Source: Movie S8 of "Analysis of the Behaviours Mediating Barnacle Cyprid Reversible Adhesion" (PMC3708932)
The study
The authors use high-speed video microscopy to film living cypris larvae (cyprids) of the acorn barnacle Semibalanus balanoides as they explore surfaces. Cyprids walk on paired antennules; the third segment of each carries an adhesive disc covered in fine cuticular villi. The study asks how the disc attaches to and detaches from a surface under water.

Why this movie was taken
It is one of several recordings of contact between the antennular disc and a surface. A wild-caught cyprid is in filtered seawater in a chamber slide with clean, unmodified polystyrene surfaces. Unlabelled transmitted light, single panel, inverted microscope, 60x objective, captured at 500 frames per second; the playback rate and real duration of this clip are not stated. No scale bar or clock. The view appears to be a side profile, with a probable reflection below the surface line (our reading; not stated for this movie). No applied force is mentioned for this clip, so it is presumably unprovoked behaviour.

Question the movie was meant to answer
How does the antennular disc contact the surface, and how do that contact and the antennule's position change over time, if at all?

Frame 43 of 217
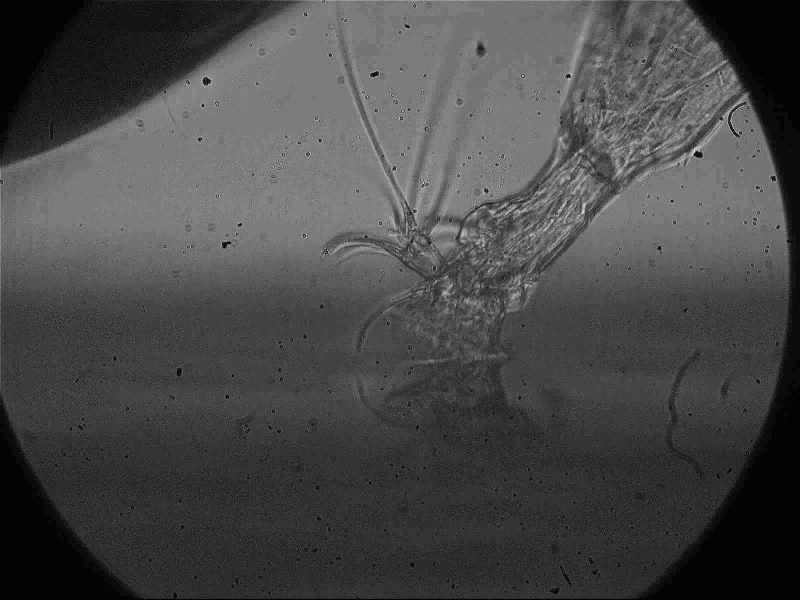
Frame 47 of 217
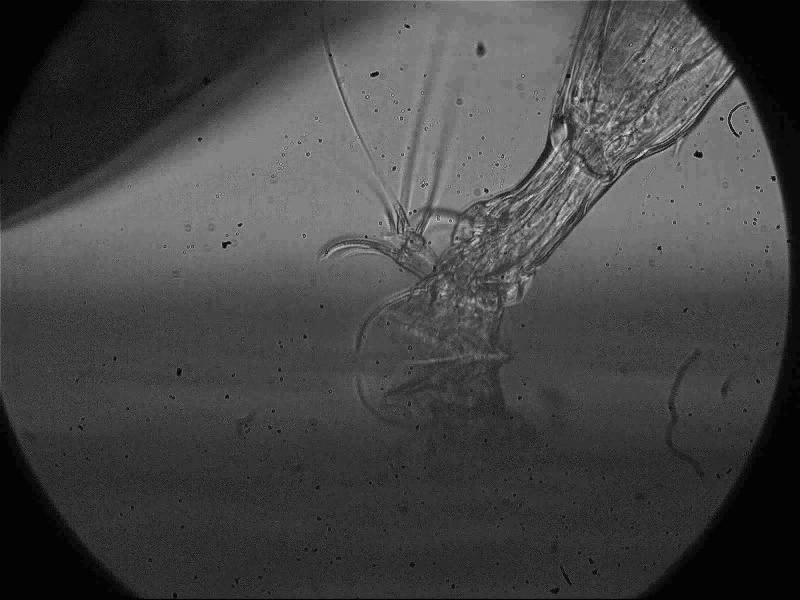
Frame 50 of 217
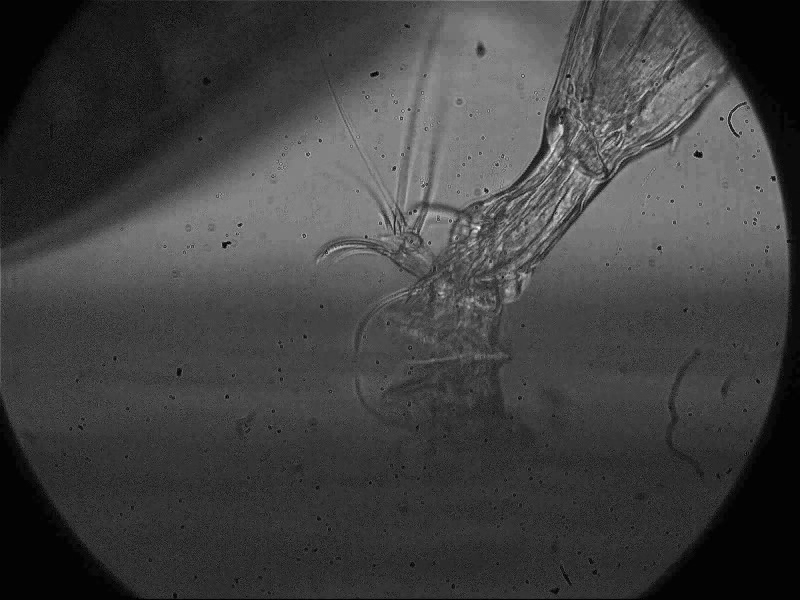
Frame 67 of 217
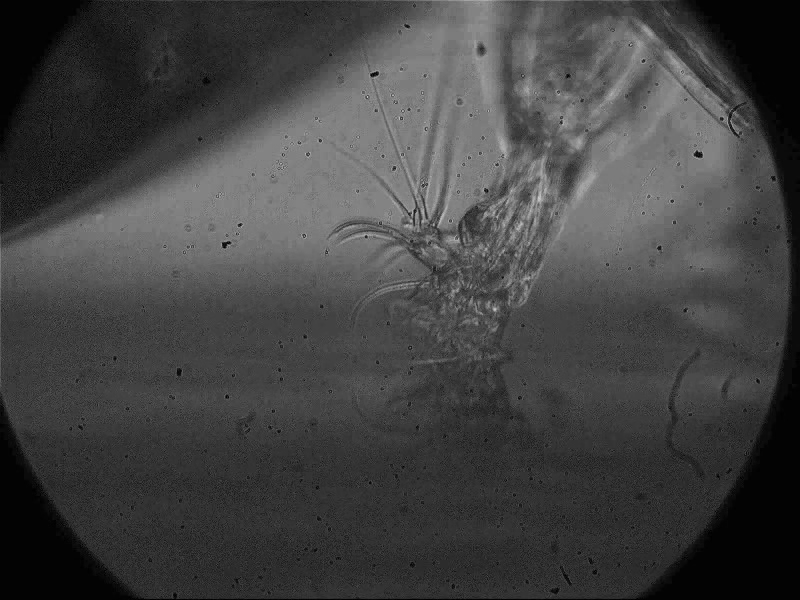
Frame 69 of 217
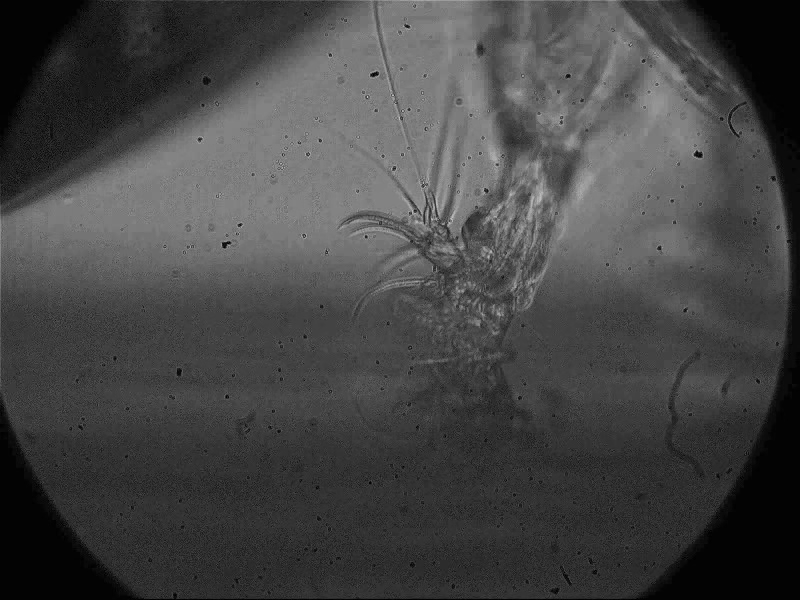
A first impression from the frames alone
The body twice reaches a similar side of the anchored limb, but the disc lifts only the second time. Seen: the dark margin, probably carapace, occupies the fourth-segment side in frames 43-72 and returns at about 191-217. On the first visit the limb leans steeply but stays extended and largely in focus, and the contact line holds. Before the second visit the segment above the disc folds strongly out of the viewing plane (187-192), and the contact collapses. Inference: neither steep lean nor body position is enough for release. The effective trigger may be out-of-plane folding or twisting about the limb axis, perhaps when the articulation above the disc reaches its limit. This would let a larva survey widely from one foothold and release by a specific movement. Earlier weakening of the bond, or muscle action at the disc, could also explain the difference.

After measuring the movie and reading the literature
Barnacle foot began peeling before limb folded
In one filmed release, a barnacle larva's sticky foot had held through steep leaning, and one edge was already pulling back before the limb folded, so the fold is not shown to be what set it free.

No test here can establish what triggers release: there is one release in Movie S8, one view, and no measured force or twist. What can be checked is whether the first reader's comparison holds.

A cyprid often keeps one foot planted while its body swings about. In S8 the body comes to the fourth-segment side while the limb leans about 36-45 degrees, and the contact line persists. Later, at frames 188-192, the disc comes up at a smaller lean, about 27-35 degrees, and hangs by one edge to the end. In this hold, then, lean alone did not decide release.

The two visits are not a matched pair. The second mainly darkens the upper right, and the margin on the left appears only as the disc is coming up. Nor was the limb extended and sharp throughout the earlier hold: it was foreshortened and blurred in frames 1-22 and about 66-105. Those bends were probably to the opposite side of the focal plane, judging by joint brightness, so they argue against folding in general but do not test the bend seen at release.

The bond was also changing beforehand. The left end of the contact line retreated from x of about 403 to 433 by frames 171-186, and a wedge opened there from about 174. This step was complete before the limb passed through focus at 181-182. The retreat was not perfectly steady and the right end flickers by about 10 pixels, so the width loss is approximate. The limb was already swinging, so one movement could have caused both the retreat and the collapse.

Of five other movies opened, only S2 lets a side-view peel be followed. There the far edge rises during a steady 60-degree lean with limb sharpness nearly constant. That one release needed no fold like S8's. S5 shows a large rotation held before release.

My reading is leverage-driven edge peeling, already begun when the fold finished it. The timing is seen; the cause is inferred. A release that depends on bending direction remains open at low probability.

The paper already says that release is by twisting or peeling, started at a fringe by leverage or sometimes spontaneously, that torsion to about 70 degrees is tolerated, and that S8 shows a foot held by its periphery. All four figures were viewed. What remains new is a single-event time course. Five searches found no closer account; one relevant 2002 paper was not read.

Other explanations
1. Folding out of plane in any direction triggers release (about 5%). For: fold and collapse overlap. Against: blurred, foreshortened postures are held at 1-22 and 66-105; S2 peels without one.
2. Bending or twisting to one particular side triggers release (about 17%). For: joint core/surround brightness is 0.72-0.84 in the held out-of-focus postures, 0.84-0.86 near focus and 0.96-1.04 at 184-189, consistent with opposite defocus; so the earlier holds do not test the release-side bend. Against: hand-placed joints, possible shadow from the dark body, uncalibrated; left edge had stepped back by 175; n=1.
3. Time-dependent 'spring-loaded' fringe peeling, reported in the paper for a few cases (about 10%). For: slow left-edge retreat from about frame 60. Against: the later step coincides with limb motion; start of hold not filmed.
4. Muscle action at the disc (about 3%): not testable here.
5. Viewing artefact: may explain part of the pre-fold narrowing, but not the open wedge and edge-hanging at 192-217.

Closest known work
PMC3708932 (opened), nearest: same movie; resistance to large displacement and torsion, then edge peel by leverage or twist, then hanging by the periphery. Left as new: only the S8 time course, from one event.
PMC9254672 (opened, keyword passages): Wanella cyprids step and jerk on attached antennules; no detachment mechanics in those passages.
PMC5378130 (opened, keyword passages): inspection as body oscillation about a fixed attachment through a wide angle range, like the sweep here; no disc-level view.
PMC5361150 (not opened; search listing): adhesive glands of Octolasmis. PMC10653703 (not opened; search listing): artificial dry adhesive released by contraction plus twisting.
Lagersson & Hoeg 2002, antennulary biomechanics (cited in PMC5378130): not read.

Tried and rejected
Tests the trigger claim needs and that cannot be run here: fold and twist angles from a second view, many natural holds, and applied torsion. Reflected-edge tracking locked on a static speck. Relative-threshold edge tracking was capped at x=425. Absolute thresholds 10, 12 and 15 give the same overall left-edge retreat, with dropouts to other specks, and unstable total width. Matching the body visits by dark area failed. The simplest counterargument, that earlier blurred holds refute folding as a trigger, was narrowed: they were probably bends to the other side. The S2 edge row in a check saturates at 440 after frame 50, so it dates only the onset. S4, S5 and S9 give no usable trigger test; S3 leaves between 93 and 96 with no resolved peel. No physical scale or real time is given.

